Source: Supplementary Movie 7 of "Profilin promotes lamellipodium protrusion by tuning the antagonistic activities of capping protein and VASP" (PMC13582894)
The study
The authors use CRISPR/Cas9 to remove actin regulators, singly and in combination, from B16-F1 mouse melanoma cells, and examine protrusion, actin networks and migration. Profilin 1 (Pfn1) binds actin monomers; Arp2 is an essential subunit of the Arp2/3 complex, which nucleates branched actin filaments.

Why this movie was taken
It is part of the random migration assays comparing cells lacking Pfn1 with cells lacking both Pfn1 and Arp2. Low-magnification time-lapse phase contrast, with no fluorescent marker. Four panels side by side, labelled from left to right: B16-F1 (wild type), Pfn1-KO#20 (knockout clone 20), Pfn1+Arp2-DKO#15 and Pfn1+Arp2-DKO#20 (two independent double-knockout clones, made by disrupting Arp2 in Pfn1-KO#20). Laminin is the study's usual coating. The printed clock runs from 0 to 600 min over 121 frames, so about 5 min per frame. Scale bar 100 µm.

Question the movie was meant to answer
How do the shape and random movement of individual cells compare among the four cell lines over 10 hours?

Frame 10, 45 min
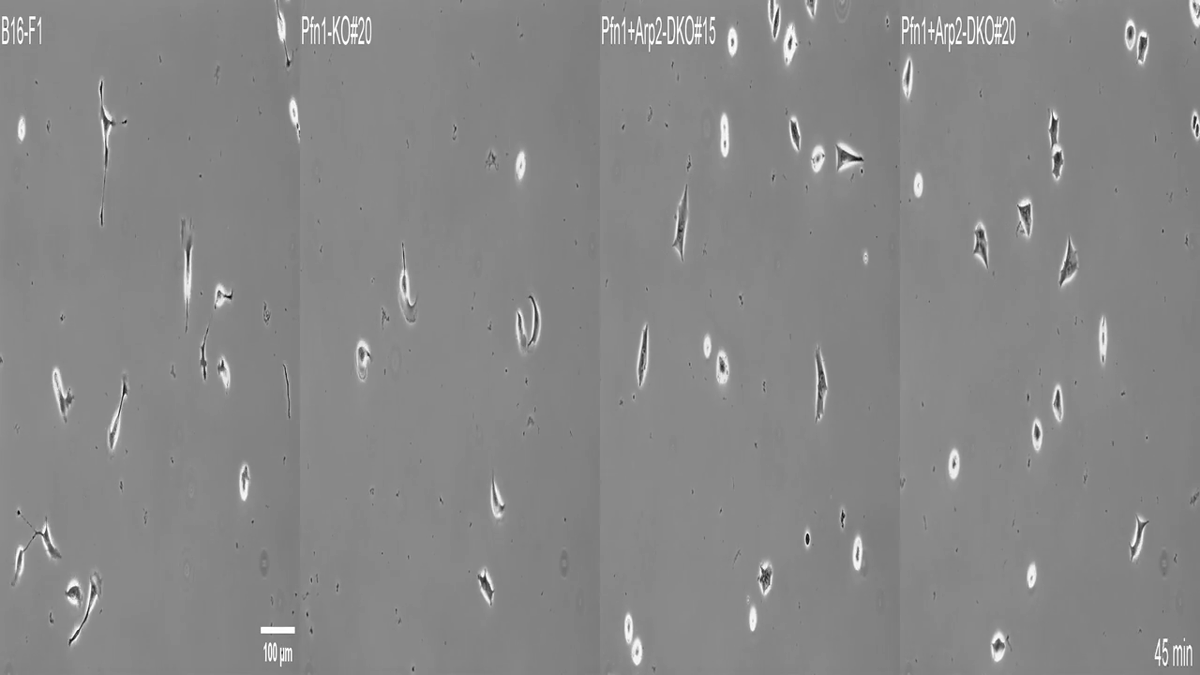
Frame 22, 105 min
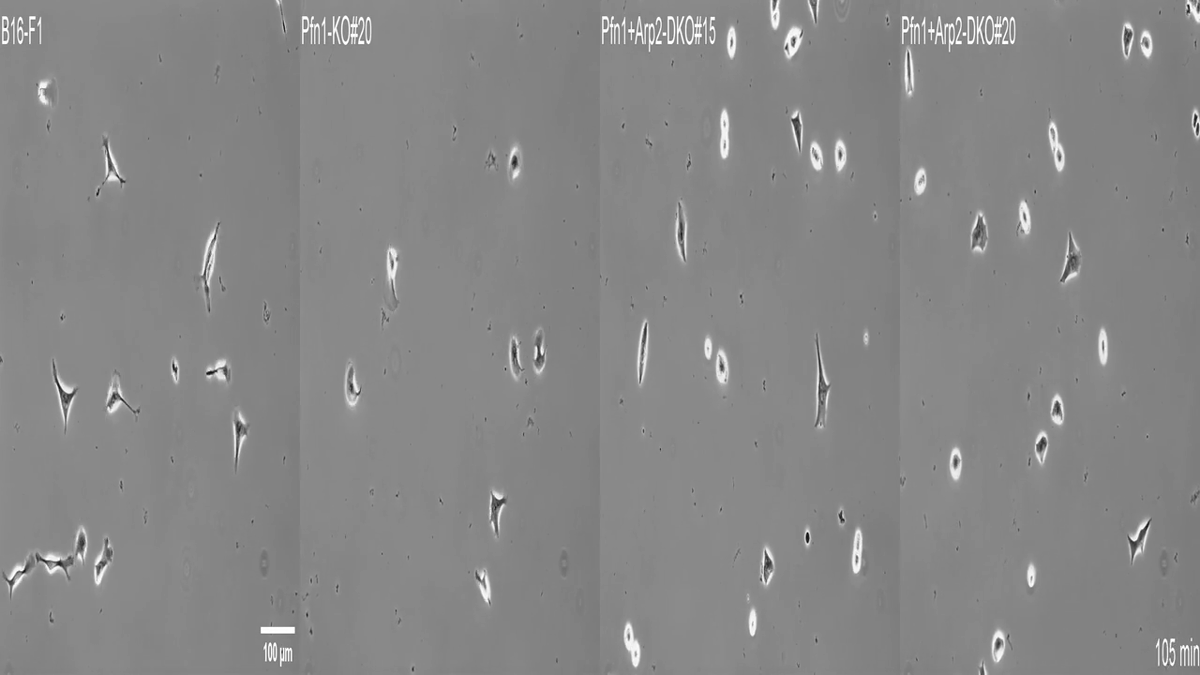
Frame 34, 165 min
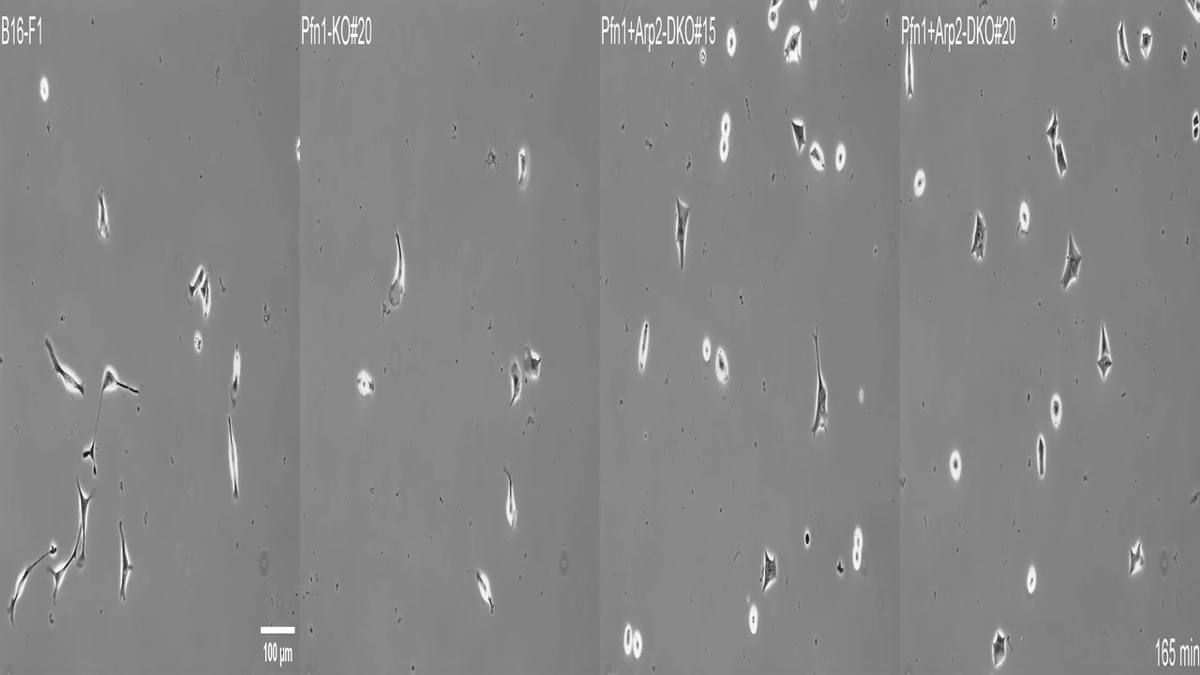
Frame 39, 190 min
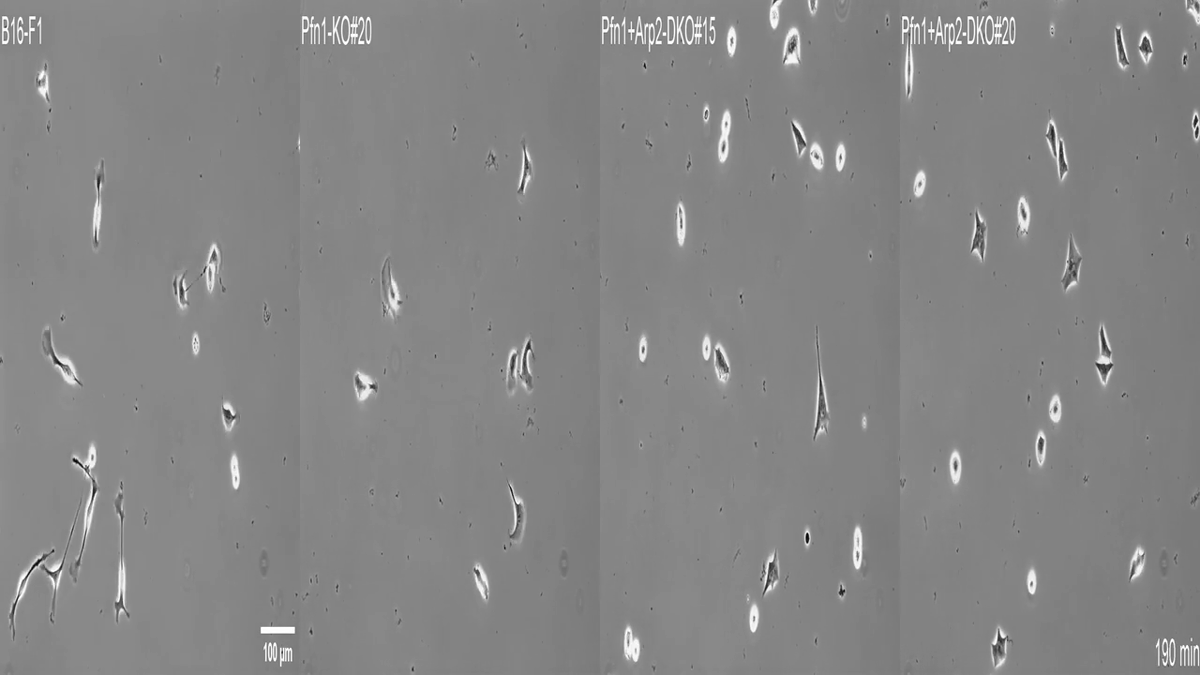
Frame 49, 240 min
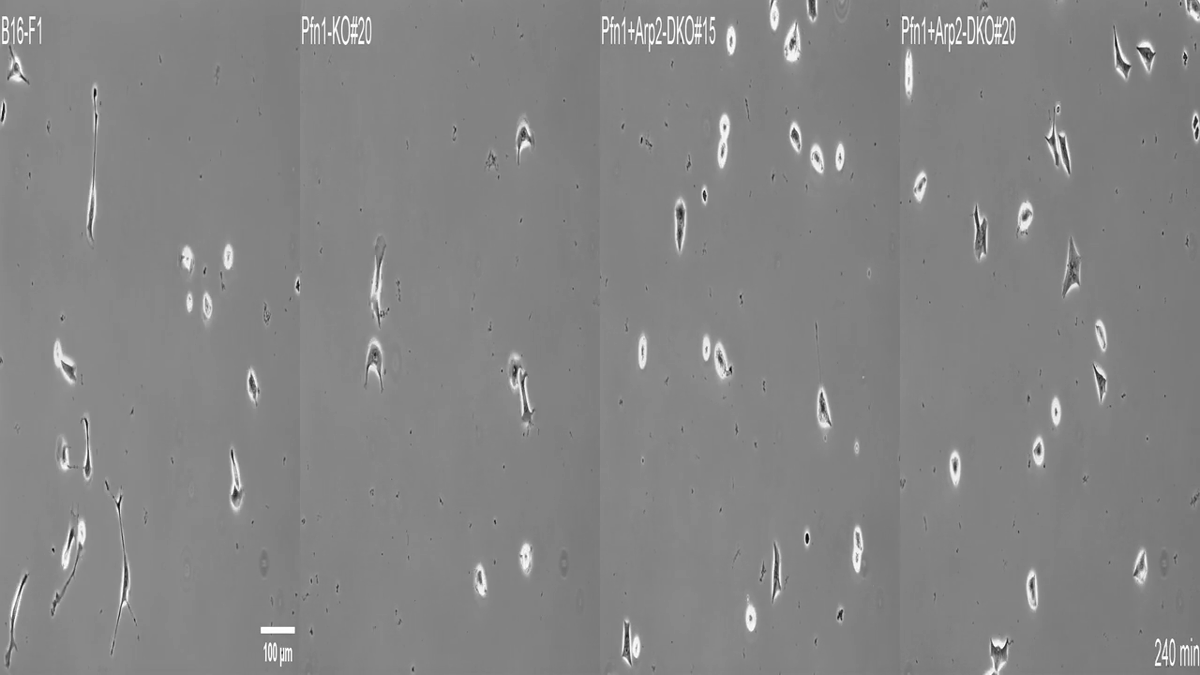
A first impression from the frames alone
A wild-type cell probably sheds a piece of itself, which persists as a tiny round body for about 9 hours. Seen: at about 30 min a cell sends a dark process downward. By 45-50 min the process ends in a slender swelling joined to the cell by one hair-thin thread, and by 65 min the thread is gone and the swelling is free. No rounding or two-lobed stage precedes this. By 85 min the piece is a small, bright, round body, much smaller than its neighbours. It drifts a little, never spreads broadly or divides, and looks smaller and darker after about 530-580 min. It is the same small body that later holds the hair-thin tail at 325-340 min. My notes treated it as a small cell and did not trace its origin. Inference: a stretched, anchored end may pinch off as an anucleate fragment (cytoplast), so failed tail retraction can cost a cell cytoplasm. The alternative is a small pre-existing cell that emerged from under the other and was briefly tethered to it.

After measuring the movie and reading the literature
Melanoma cells pinch off crawling pieces of themselves
A normal mouse melanoma cell stretches out one end, the thin thread joining it snaps, and the freed piece moves about for roughly two and a half hours, sits as a small bright ball for hours and finally collapses; this matches a type of giant vesicle (blebbisome) already described in the same cell line.

A wild-type B16-F1 cell in Movie 7 does lose a piece of itself. Between frames 4 and 7 a thin fan grows from one end of a small cell whose other end carries a second process. The fan advances, the neck thins to a thread by frames 10-11, and by frame 13 the piece is free. No separate small cell was visible there in frames 2-6. Visible area is roughly conserved: about 820-880 pixels before, then about 500-550 for the parent and 420-460 for the piece. That argues against a hidden neighbour; the lack of rounding argues against division, though a division before the movie began cannot be excluded.

The piece is not inert. For about 2.5 h it changes shape and shifts by about 8 um per 5 min, against 1.2 um for stuck debris, although net travel is only about 40 um. After touching neighbours (frames 42-47, identity followed by eye) it becomes a nearly still bright ball about 21 um across, halo included. It shrinks suddenly at 525 min and is a dark remnant by 580 min. The observation is confirmed, with one correction: the piece began as an advancing protrusion, so 'failed tail retraction' is not what this event shows. Lack of a nucleus is untested.

It repeats: 7 clear events in the 3 wild-type panels examined, six of them in Movies 2 and 8.

The paper does not mention it in the text, Methods, supplement text, Supplementary Fig. 8 or the review file. But the phenomenon is published. PMC11906356 describes 'blebbisomes' from B16-F1 cells, with B16 plated on laminin, released in one retraction event when a membrane nanotube is severed. They are motile, lack a definable nucleus, average about 15 um in B16-F1 and survive about a day. Cell line, coating, severed tube and behaviour match; this piece is larger and collapsed sooner. I put this explanation at about 85%.

A mutant difference is suggestive only. No clear event was seen in five Pfn1-knockout panels (0 in about 485 object-hours, against 7 in about 373). Normalising by time spent stretched weakens this: in Movies 7 and 8 wild-type cells are stretched for 134 object-hours and Pfn1-knockout cells for only 49, and 0 against 3 events is then unremarkable. The count was post hoc, unblinded, clustered and based partly on sampled frames. I did not find profilin dependence in the passages of the blebbisome paper I read. A blinded count on the original files with a nuclear dye would settle both open points.

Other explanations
1. Pre-existing small cell tethered to or hidden under the other: ~6%. Against: none is visible in frames 2-6, the protrusion grows continuously, visible area is roughly conserved. For: low resolution and a large piece.
2. Late cytokinesis (unequal daughters still joined): ~5%. Against: no rounding or two-lobed stage in frames 2-6, and the piece never grows, divides or spreads like a cell. For: no DNA label, the piece is large, and in frame 1 the parent touches another cell, so a division before the movie cannot be excluded.
3. Apoptotic body or blister: ~3%. Against: the piece re-elongates (frame 17), moves, and collapses only at frames 106-117; the parent stays active. For: it does end by collapsing.
4. Debris or display artefact: ~1%. Against: stuck debris moves ~1.2 um per frame against 8.0 um, and floating debris in the double-knockout panels drifts in one direction.

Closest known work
PMC11906356 (Nat Cell Biol 2025, 'Blebbisomes are large, organelle-rich extracellular vesicles with cell-like properties'): opened in passages. Same: B16-F1 cells on laminin, single retraction event, thin membrane tube severed, motile body 10-20 um, no definable nucleus, survival ~23 h. Differs: there the body stays attached to the substrate as the cell moves on; here the main piece arises from an advancing protrusion and moves off itself. Left as new: only that detail (1 event traced) and a possible mutant difference, which is weak.
PMC2645504 (cytofission model, PLoS Comput Biol 2009): opened in passages. Crawling leading edges tear large multinucleate cells or myosin-II mutant Dictyostelium apart; similar mechanical idea, different cells.
PMC12540046 and PMC12905855 (blebbisome commentary and review): seen in search only, not opened.
PMC5206284 (moving lamellipodial fragments, model): seen in search only, not opened.

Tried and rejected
Automatic tracking jumped to a touching neighbour at frame 42; identity was bridged by eye at frames 42-47 and tracking restarted at frame 48. The first small-body scan gave no output and was rerun. Many hits were rejected on inspection as stationary debris, floating debris or cells cut by a panel edge. Movie 8 wild-type frames 13-14 were left out because several processes cross there. Three further mutant panels of Movie 8 (EVM-KO, Pfn1-KO, EVM+Pfn1-KO) were viewed every third or fourth frame with no clear event. A profilin and Ena/VASP dependence was considered and lowered after normalising by stretched time. The total in a check for 'all other' lines used a wrong sum and is not used. A search for B16F10 lung cytoplast work recalled from memory did not return it, so it is not evidence.

